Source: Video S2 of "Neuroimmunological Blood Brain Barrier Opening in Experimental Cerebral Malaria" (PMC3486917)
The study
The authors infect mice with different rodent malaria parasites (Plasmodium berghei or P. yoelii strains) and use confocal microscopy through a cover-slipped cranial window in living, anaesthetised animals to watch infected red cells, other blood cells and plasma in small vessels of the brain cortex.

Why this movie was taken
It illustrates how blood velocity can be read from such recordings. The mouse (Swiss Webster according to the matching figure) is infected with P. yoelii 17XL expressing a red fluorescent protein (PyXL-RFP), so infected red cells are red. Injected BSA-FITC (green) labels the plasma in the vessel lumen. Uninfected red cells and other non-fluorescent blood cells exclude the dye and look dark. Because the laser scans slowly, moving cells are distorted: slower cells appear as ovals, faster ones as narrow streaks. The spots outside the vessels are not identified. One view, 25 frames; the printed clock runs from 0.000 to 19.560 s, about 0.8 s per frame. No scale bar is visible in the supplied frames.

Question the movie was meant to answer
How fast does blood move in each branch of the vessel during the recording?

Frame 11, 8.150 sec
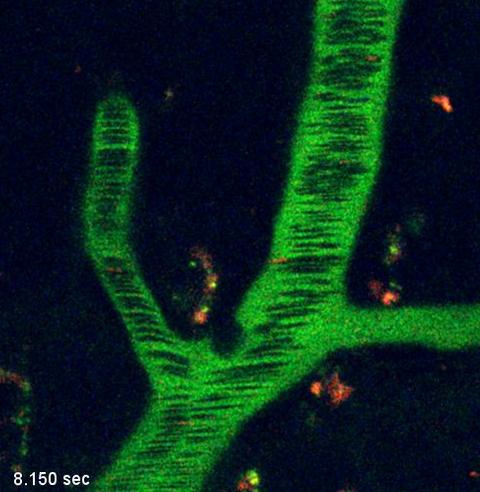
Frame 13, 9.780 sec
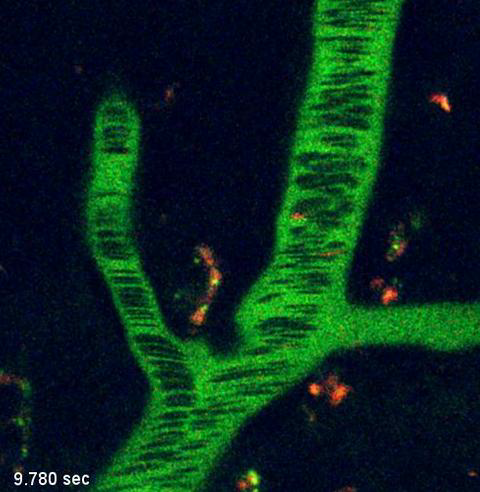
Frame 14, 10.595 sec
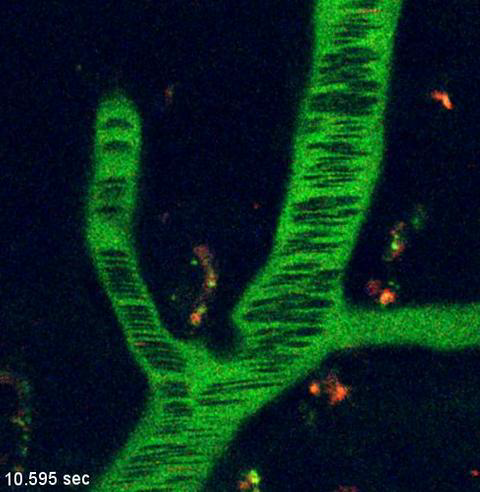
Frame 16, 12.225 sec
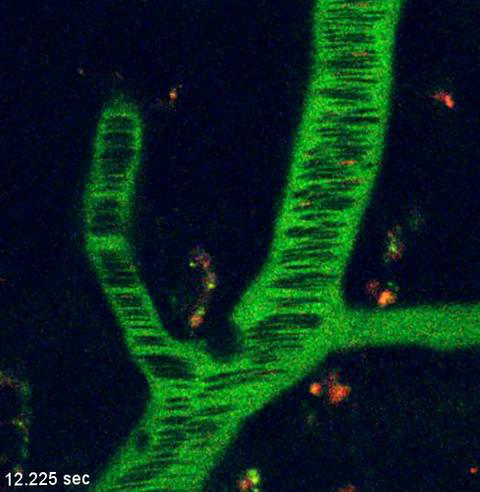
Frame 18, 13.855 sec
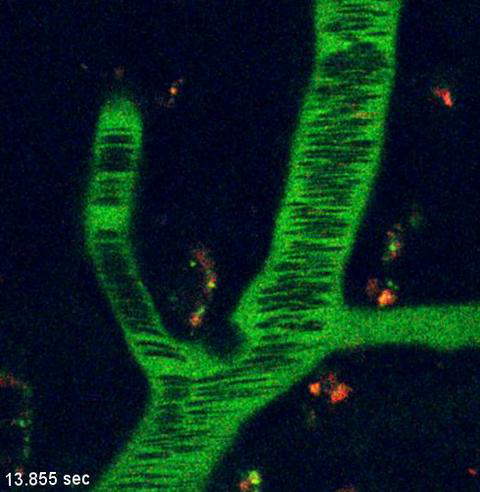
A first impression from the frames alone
The plasma-only interval is sampled so sparsely that fast, isolated cells could have passed unseen. Seen: the branch lies nearly along the scan lines and occupies about a tenth of the frame height. From the frame time, it is therefore scanned for only roughly 70-80 ms in each 0.8 s. Inference: fourteen empty frames sample about 1 s of an interval of about 11 s. At the speed seen in frame 23, a red cell would cross the visible segment in a few tens of ms. The branch may have been stopped, leaking plasma, or already fast with rare cells. Fourteen empty samples followed by three occupied ones still support a real change in cell supply, but not that the onset of fast flow was at frame 23. This qualifies the notes' reading of ten seconds without cells.

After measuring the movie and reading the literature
Empty vessel branch may hide fast, rare cells
A small brain vessel shows no clear blood cell in 14 of 14 frames, but each frame samples it so briefly that a single fast cell would usually be missed (a slow one would not), so the clip cannot say when fast flow began.

What this clip cannot show comes first: there is no plasma tracer and no fast line scan, so neither the flow speed during the empty interval nor any unseen cell can be demonstrated. The case is one branch in one mouse.

Slow dark cells leave the branch in frames 1-8; 0 of 14 frames (9-22) show a clear cell; 3 of 3 frames (23-25) hold streaks. Three of the empty frames have one small dark patch under a looser threshold, apparently at the lumen edge, which I take for wall motion. Green level and drift give no sign of a focus artefact.

The reader's sampling argument holds. The branch fills about 41 of 492 rows, so each frame looks into it for at most 65-70 ms. In a simulated scan, one cell at streak speed has a 6-9% chance of appearing in any of the 14 frames, whichever line time or threshold I used. A steady one or two fast cells per second could easily leave all 14 empty; five per second would not. Frames 23-25 contain at least 5 streaks (2, 2, 1), a supply I infer to be above that limit. So a change in cell supply is supported, while the onset of fast flow is not fixed.

The caveat needs a limit the reader omitted. Cells moving up to 13 um/s would be seen nearly always. Cells in frames 1-8 moved at about 2-6 um/s, so a missed cell needs a large speed-up first.

Some speed-up is seen. Shifts over 7 frame pairs are 13, 16, 15, 12, 19, 24, 37 px, so the branch was not slowing to a stop when cells vanished. Whether this continued is untested, and two measurements speak against fast flow in the gap: extrapolation falls far short of streak speed by frame 23, and the cell-free layer downstream did not clearly widen, narrowing at one of two sections. I have lowered my estimates accordingly.

Video S6 gives a limited parallel: a side branch with isolated single-frame cells in 2 of 22 fast-phase frames and a still cell in 8 of 8 slow-phase frames. Video S1 has no such branch in 32 of 55 frames viewed.

The paper reports slow cells and an abrupt late rise, but not the empty interval or its sampling in the passages, Fig. S1 and Fig. S2 that I read. That slow imaging misses brief capillary events is known (PMC10495839). This is a sound, conditional caveat about one clip, not new biology.

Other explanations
(1) Slow or moderately accelerating plasma column, then a jump (about 42%). For: no cells needed; agrees with the authors' 'abruptly'; at 37 px/frame it needs a column of about 520 px (68 um), at 15 px/frame about 210 px (28 um). Extrapolation stays slow (linear fit 77 px/frame at frame 22). Against: needs a long cell-free column; not visible beyond the field. (2) Fast but cell-poor flow before frame 23 (about 30%). For: speeding up before the gap; plasma at the branch's right end 115-117 in frames 6-8, 120-129 in 9-22, 127 in frame 25, with slow plasma dimmer in Video S6, but blur confounds this and only one fast value exists. Against: log fit reaches streak speed only near frame 40; the downstream cell-free wall layer, which fast plasma should widen, did not significantly widen in section 1 (16.1 to 19.4 px, p=0.16) and became narrower in section 2 (40.5 to 27.6 px, p=0.014). (3) Stopped for part of the gap (about 23%). For: narrower layer in section 2; a Video S6 cell stands still for 8 of 8 frames. Against: flow was accelerating at frame 8. (4) Focus, bleaching or frame artefact (about 5%): drift about 4 px, stable green, neighbouring streaks stay sharp. Percentages are judgements.

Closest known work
Nearest: PMC10495839 (opened, passages), Bessel-beam two-photon imaging of capillary stalls: z-stacks observe each capillary for a small fraction of the acquisition and slow OCT misses short stalls. Same principle, temporal undersampling of capillary flow; differs in that short stalls are missed, here fast isolated cells, and no malaria. PMC12340613 (opened, passages): counts red cells as dips in plasma signal in 300 ms point recordings, a suitable remedy. PMC6610068 (abstract only): scan speed and direction bias measured cell size and speed. PMC3486917 is the source (opened). Left as new: only the numbers for this clip and the roughly threefold speed-up before its gap.

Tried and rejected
Went against or failed: downstream wall-layer width as a plasma-flow meter did not show fast outflow in the gap (section 1 p=0.16; section 2 opposite direction, p=0.014; it also narrowed from frames 9-15 to 16-22, 33.4 to 21.9 px, p=0.021; sections disagree on frames 23-25, p=0.020 and 0.50). Exponential speed-up reaching streak speed at frame 23: not supported (frame 39.5). Plasma brightness as a speed gauge: clear in Video S6 (about 80 slow, 123 fast) but only about 7% here and confounded. Lumen widening: within drift. Video S1 dark-fraction count: region includes pixels outside the vessel, uninformative. My earlier statement of several streaks in each frame was too strong: 2, 2 and 1 components were counted. Cannot be run on this clip: tracer or kilohertz line scan. Six literature searches found no report of this specific event.

